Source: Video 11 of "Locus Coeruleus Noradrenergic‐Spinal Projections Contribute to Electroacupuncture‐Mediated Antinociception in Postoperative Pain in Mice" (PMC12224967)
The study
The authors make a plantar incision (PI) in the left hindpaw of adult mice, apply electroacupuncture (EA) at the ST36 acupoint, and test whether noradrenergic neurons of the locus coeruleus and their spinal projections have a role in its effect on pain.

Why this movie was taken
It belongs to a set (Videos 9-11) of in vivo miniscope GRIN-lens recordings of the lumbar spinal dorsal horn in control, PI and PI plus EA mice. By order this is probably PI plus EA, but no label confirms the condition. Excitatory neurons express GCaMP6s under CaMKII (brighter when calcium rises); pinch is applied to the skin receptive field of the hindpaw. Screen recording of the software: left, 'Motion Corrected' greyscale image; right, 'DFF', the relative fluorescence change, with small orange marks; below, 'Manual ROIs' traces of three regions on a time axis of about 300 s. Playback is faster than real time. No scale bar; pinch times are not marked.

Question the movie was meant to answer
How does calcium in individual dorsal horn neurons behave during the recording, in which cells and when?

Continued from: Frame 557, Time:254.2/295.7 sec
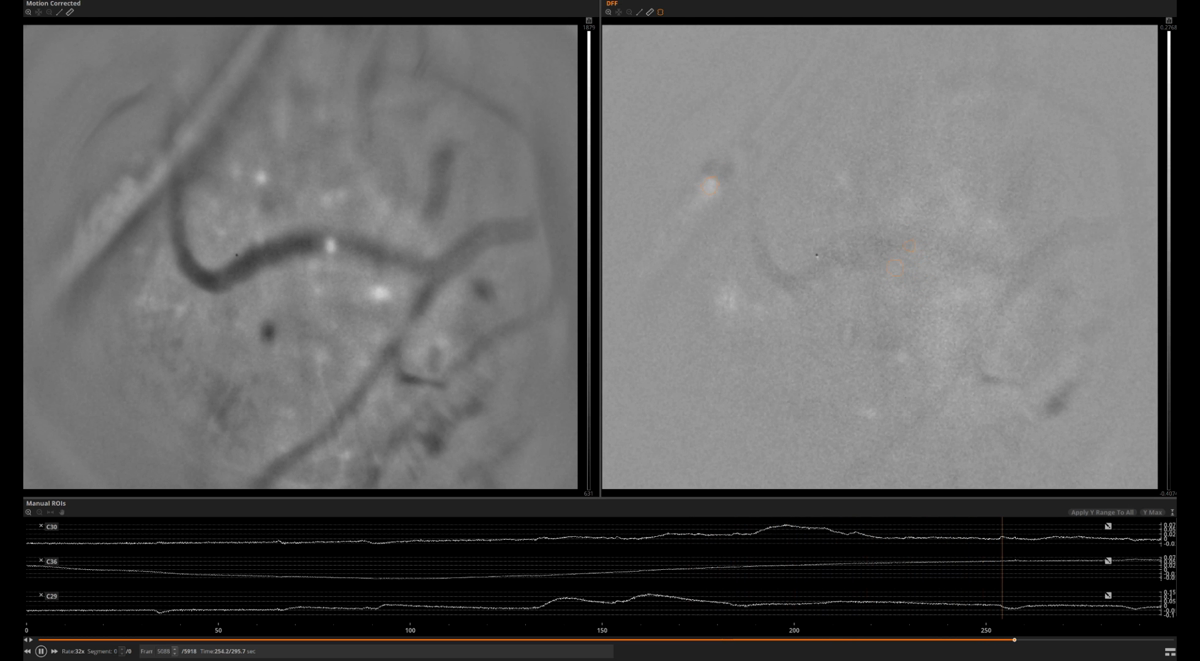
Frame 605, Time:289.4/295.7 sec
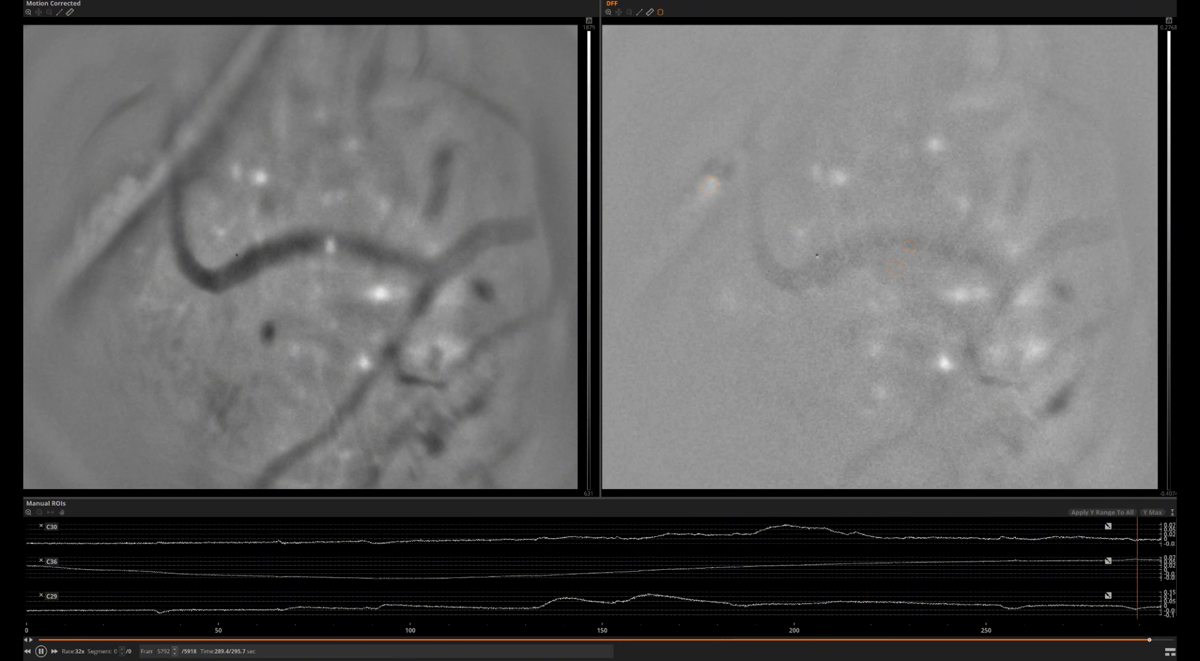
The dorsal horn finishes its seventh episode, rests unevenly, then enters an eighth burst that lights many separate cell bodies. By about 257 s the diffuse GCaMP6s rise condenses into compact spots above the crossing vessel and in the vessel-rich patch, some more than 10% above rest. A small cell below the vessel outlasts it, fading by about 272 s. The group outside the bend falls from 5% to about 3% and then holds, so it stays active throughout. Two small cells farther below also behave independently: one remains bright, and another climbs steadily from about 274 s, before the next burst.

The eighth burst starts at 287–288 s. By 289.4 s scattered neurons on both sides of the vessel are bright together, including the bright cell below it (12%) and a cell beside the branch (18%). Several stand out in the tissue itself, which fits strong, shared synaptic input driving spikes. The cell beside the branch has followed most bursts, so it is not a new recruit. The vessels darken again.

Neither central marked cell joins. C29 dips, but darkening of the vessel around that cell prevents reading this as inhibition. Pinch is plausible but unmarked.

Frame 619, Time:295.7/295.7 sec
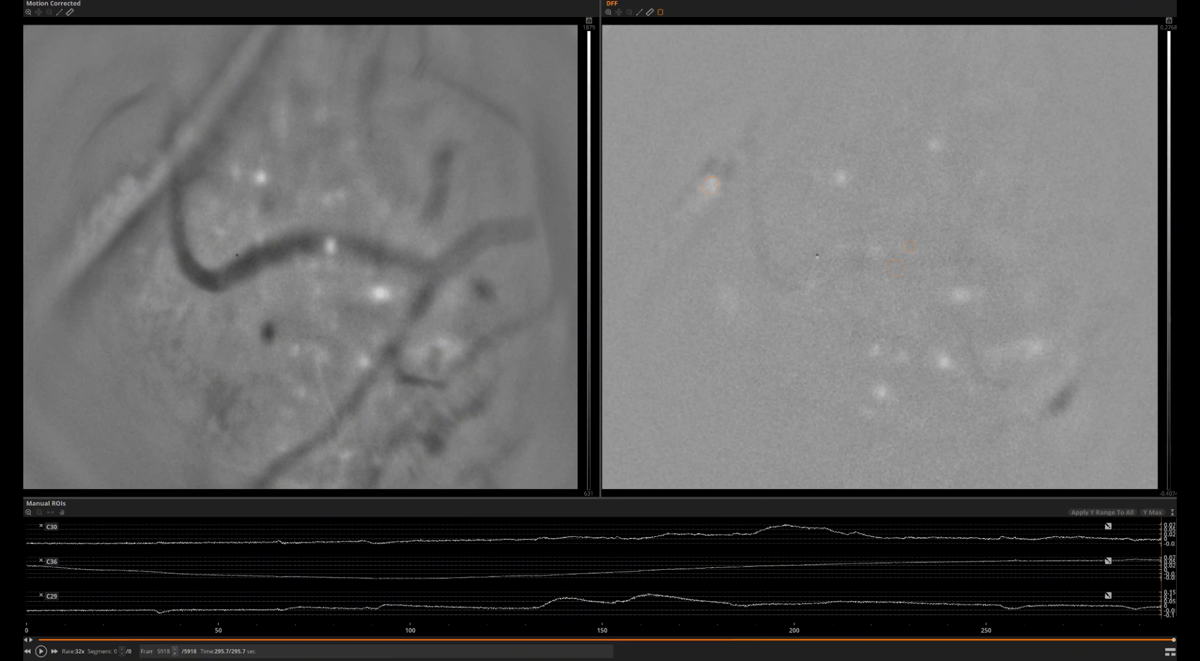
The eighth burst subsides, but a scattered set of neurons still holds raised calcium when the recording ends. The shared, diffuse GCaMP6s signal around the branch point weakens by about 291 s and is almost gone by 295.7 s. The bright cell below the crossing vessel, the cell beside the branch, two cells above the vessel and part of the vessel-rich patch lose about a third to a half of their peak but stay well above reference. A small cell farther below keeps climbing to about 8%, continuing a rise that began before the burst, so ongoing spiking or maintained drive is likelier there than slow indicator decay. The group outside the bend also stays active. The crossing vessel's darkening clears with the diffuse glow, as after earlier bursts.

Neither central marked cell joins, and C29 recovers from its dip. The slow responses of the marked cells (C29 mainly about 133–180 s, C30 about 163–222 s) therefore represent poorly the bursts that unmarked cells follow repeatedly. Without marked pinch times this animal alone cannot show whether EA reduced the response.

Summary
The dorsal horn receives nociceptive input from the hindpaw. GCaMP6s reports calcium entering its labelled neurons through synaptic drive and spiking. The opening card states that the transients are induced by pinch after EA at ST36. Over about 296 s the tissue shows two kinds of activity.

Broad bursts begin near 34, 65, 90, 132, 153, 184, 254 and 287 s, with a weak one near 216 s. Most start as diffuse signal, probably dendrites and axons. The same unmarked cells near the vessel branch point follow nearly all from the second onward, rising within one to three seconds and usually losing half their signal in about 1–5 s. Vessels darken with each burst; glowing tissue behind absorbing vessels, with a broad background subtracted, explains most of this, and slight movement may add to it.

Slower activity occurs in a few cells. The marked cell on the crossing vessel steps up slightly after the second and third bursts and strongly after the fourth and fifth. Its neighbour holds a low plateau from about 168 s and peaks near 199 s. The bright cell below the vessel responds to the first burst, then peaks near 167 s, at 211–230 s and with the eighth burst. A group outside the bend switches on near 250 s and stays on.

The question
The movie answers this largely. It shows which cells change and when. The marked cell on the vessel (C29) rises mainly at 133–150 s and 155–180 s; its neighbour (C30) from 163 to 222 s. C36 drifts beside displaced patches and gives no reliable neuronal response. Unmarked cells carry the broad bursts.

Pinch times are not marked, so no single burst can be assigned. Pinch is nevertheless likely: including the weak episode, bursts average about 32 s apart, and in the companion PI recording similar bands recur about every 28–33 s with all three marked cells rising sharply each time. The marked cells here rise less and not in step with most bursts. Different animals, hand-picked cells and scales prevent attributing that to EA.

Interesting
1. The marked cell on the vessel responds after four successive bursts with growing rises (about 3, 4, 11 and 10%), each starting or peaking later than the strip, then barely follows later bursts. Build-up of excitability with repeated input followed by inhibition could do this. I am fairly sure of the timing, unsure of the cause. Timed pinches with and without spinal α2-adrenoceptor block would test it.

2. Adjacent neurons are active for tens of seconds at different times (141–165, 199, 214–230 s). Local inhibition or separate inputs could assign activity to different cells. Confidence in the cause is low. Silencing inhibitory interneurons during timed pinches would test this, ideally with labelled cell types: in rat dorsal horn CaMKIIα is also found in inhibitory neurons (PMC5869946).

3. The group outside the bend turns on within about three seconds and stays on for over 40 s, and another cell ramps up from 274 s without a burst. Persistent firing or a local tissue displacement could produce this. Confidence is low. Two-photon imaging with a calcium-insensitive reference dye would separate them.

